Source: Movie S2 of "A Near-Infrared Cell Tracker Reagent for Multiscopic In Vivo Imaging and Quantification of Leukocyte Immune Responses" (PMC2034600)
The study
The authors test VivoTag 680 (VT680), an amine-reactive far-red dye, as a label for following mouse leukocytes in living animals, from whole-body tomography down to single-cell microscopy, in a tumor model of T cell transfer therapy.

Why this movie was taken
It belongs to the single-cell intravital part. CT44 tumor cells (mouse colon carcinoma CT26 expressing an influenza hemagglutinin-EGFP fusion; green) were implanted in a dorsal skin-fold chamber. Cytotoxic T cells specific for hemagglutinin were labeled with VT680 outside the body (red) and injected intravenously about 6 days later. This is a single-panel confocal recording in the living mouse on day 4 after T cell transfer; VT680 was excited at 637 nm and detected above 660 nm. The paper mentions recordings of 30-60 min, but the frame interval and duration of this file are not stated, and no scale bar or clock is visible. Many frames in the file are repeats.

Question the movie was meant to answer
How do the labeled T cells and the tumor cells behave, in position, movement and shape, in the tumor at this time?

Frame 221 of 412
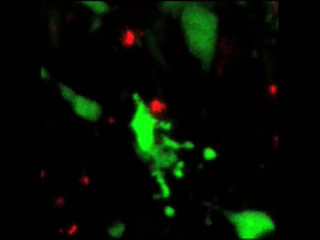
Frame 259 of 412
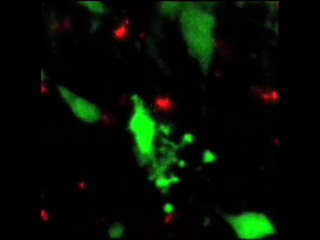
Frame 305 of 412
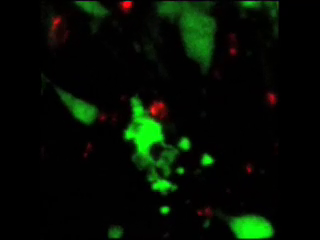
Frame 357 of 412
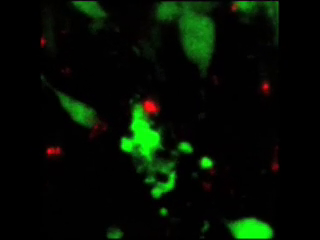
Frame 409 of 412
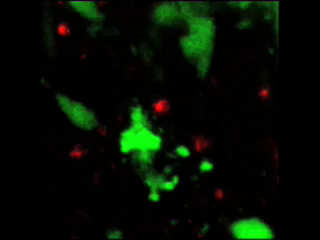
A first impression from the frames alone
An arm tip becomes a nearly isolated, stationary EGFP bead, possibly showing how the older bead arose. Seen: the arm draws out a thin extension (211-223) and its tip becomes a bulb (235). The connecting strand thins (258-293), and the bulb remains bright and near its place to 411 with only faint specks between it and the body. The older triangular bead nearby is bright and little changed from frame 1. Established: migrating cells can leave membrane-enclosed pieces behind, and tumor cells can shed cytoplasts. Inference: both beads could be anchored pieces left by the target, carrying the hemagglutinin fusion. A neck too thin or out of focus to see could remain, as happened for other lobes.

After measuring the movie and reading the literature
A frayed tumor cell buds a bead
In a living mouse, a tumor cell touched by killer T cells pushes out a thin arm whose tip swells into a bead within minutes and whose connecting thread then fades almost completely, which looks like ordinary break-up of an injured or dying cell, although the movie cannot show that the bead is cut off.

What cannot be shown comes first. This is one cell, one optical plane and no death or membrane marker, so neither detachment of the bead nor the cause of its formation can be proved. One measurement also speaks against detachment: the link between bead and body is at or below 7 grey levels in only 1 of 92 images, and stays near 16 until frame 405, above the bead's own glow of 0-5 at 9-10 px.

What is seen is still clear. The cell is bright, frayed along its lower right side, and touched at its top by two T cells. From about frame 203 an arm sends out a thin extension. It has a bulb and neck by 215-219 and a round bead by 227-231. The bead's green then rises from 12.9k to about 21k while an older bead beside it stays level. The link stays at 42-59 to frame 349, later than the reader thought, and then fades. The arm and lower body dim meanwhile, but they lose more than the bead gains, so transfer is possible and not shown. The bead keeps its place only roughly: it slips 5-7 px against the older bead and a neighbouring cell.

The same cell gives a useful count. I followed five lobes. The bottom one is left behind at frames 49-55 as the body tip pulls back, and stays apart until it fades from view. The top and small ones look separate and then rejoin. The lower one merges back without reaching haze. The bead is unresolved. So of three other lobes that reached haze level, two rejoined. I therefore put full detachment at about 0.35.

The best account is fraying of an injured or dying cell (about 0.55): a protrusion swells and its support withdraws. A living, blebbing cell is the main rival, since the body stays bright and moving and fragment count does not rise. Whole-cell migration is not seen. The older bead is isolated from frame 1, so its origin cannot be tested.

Fig 2F shows the bead absent at 12:00 and present from 15:00, under a legend that says 'suggestive of ongoing apoptosis'. The passages read do not mention it. Figs 1 and 3 show other experiments. By-eye matching gives about 39 frames per 3 min.

The nearest opened paper describes retracting apoptotic cells in culture leaving membrane that rounds into vesicles; another describes beads on strings. What remains new is one in vivo time course. Movie S1 shows no counterpart but is a weak test.

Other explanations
(a) Still tethered by a faint or out-of-plane neck (compatible with the process above): about 0.65. For: late link of about 16 against haze of 0-5 at 9-10 px; of 3 other lobes that reached haze level (7 or less), 2 rejoined (top after 37-41 and 49-69; small after 311-317), a check. Against: link ends at 7-10, and the bottom lobe stayed apart. 
(b) Living cell with dynamic blebs or branches, or a phagocyte holding EGFP: about 0.25. For: sustained movement, dendritic shape, high brightness, rejoining lobes. Against: the authors identify a cancer cell; the bead lasts about 14 min. 
(c) Piece left by a migrating living cell (the reader's reading): about 0.1. The bead forms by outward protrusion and filling. The bottom lobe, left as the body tip withdraws, fits this or apoptotic retraction equally; whole-cell migration is not seen. 
(d) Focus or display change producing the gap: about 0.1. For: the total green in bead, arm and lower body falls from 66k to about 43-49k. Against: the older bead stays steady. 
Old bead formed the same way: similar final size (about 95 px each) but already isolated at frame 1; untestable. Anchoring: untested, and the 5-7 px slip counts against tight anchoring.

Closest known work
PMC12528690 (opened, selected passages) is nearest: retracting apoptotic adherent cells leave anchored membrane that rounds into large vesicles (about 2 um) in many cell types and in 3D matrix. Same: material left as the cell withdraws, which rounds up. Differs: chemical or viral triggers in culture, many thin strands, death markers used. 
PMC4490561 (opened, selected passages): strings and beads on apoptotic monocytes shear into apoptotic bodies; beaded forms were not seen in the neuronal and epithelial lines tested. 
PMC7681101 (opened by keyword only): intravital CTL killing; no match for bleb, fragment or apoptotic body. 
PMC6068466 (listing only): vesicles shed by tumor cells in vivo. 
PMC2268880 and PMC2118741 (intravital CTL killing) could not be opened, so absence of an earlier in vivo example is not shown. 
Left as new: one in vivo time course of a bead filling at the end of a protrusion on a CTL-contacted carcinoma cell.

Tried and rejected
Global gain or bleaching as the cause of growth: rejected, old bead steady. Neck loss at 258-293: rejected, link 42-59 to 349. Apparent gap as proof of detachment: rejected, 2 of the 3 other lobes that reached haze level rejoin. Strict stationarity: rejected, 5-7 px slip. Conserved transfer from arm to bead: not shown, total falls. Late link down to haze by 361: my earlier wording, withdrawn; the link is about 16 until 405. Whole-cell break-up count: no trend. Ray neck measure: contradicts late loss, probably the tag, unresolved. S1 detector: uninformative.

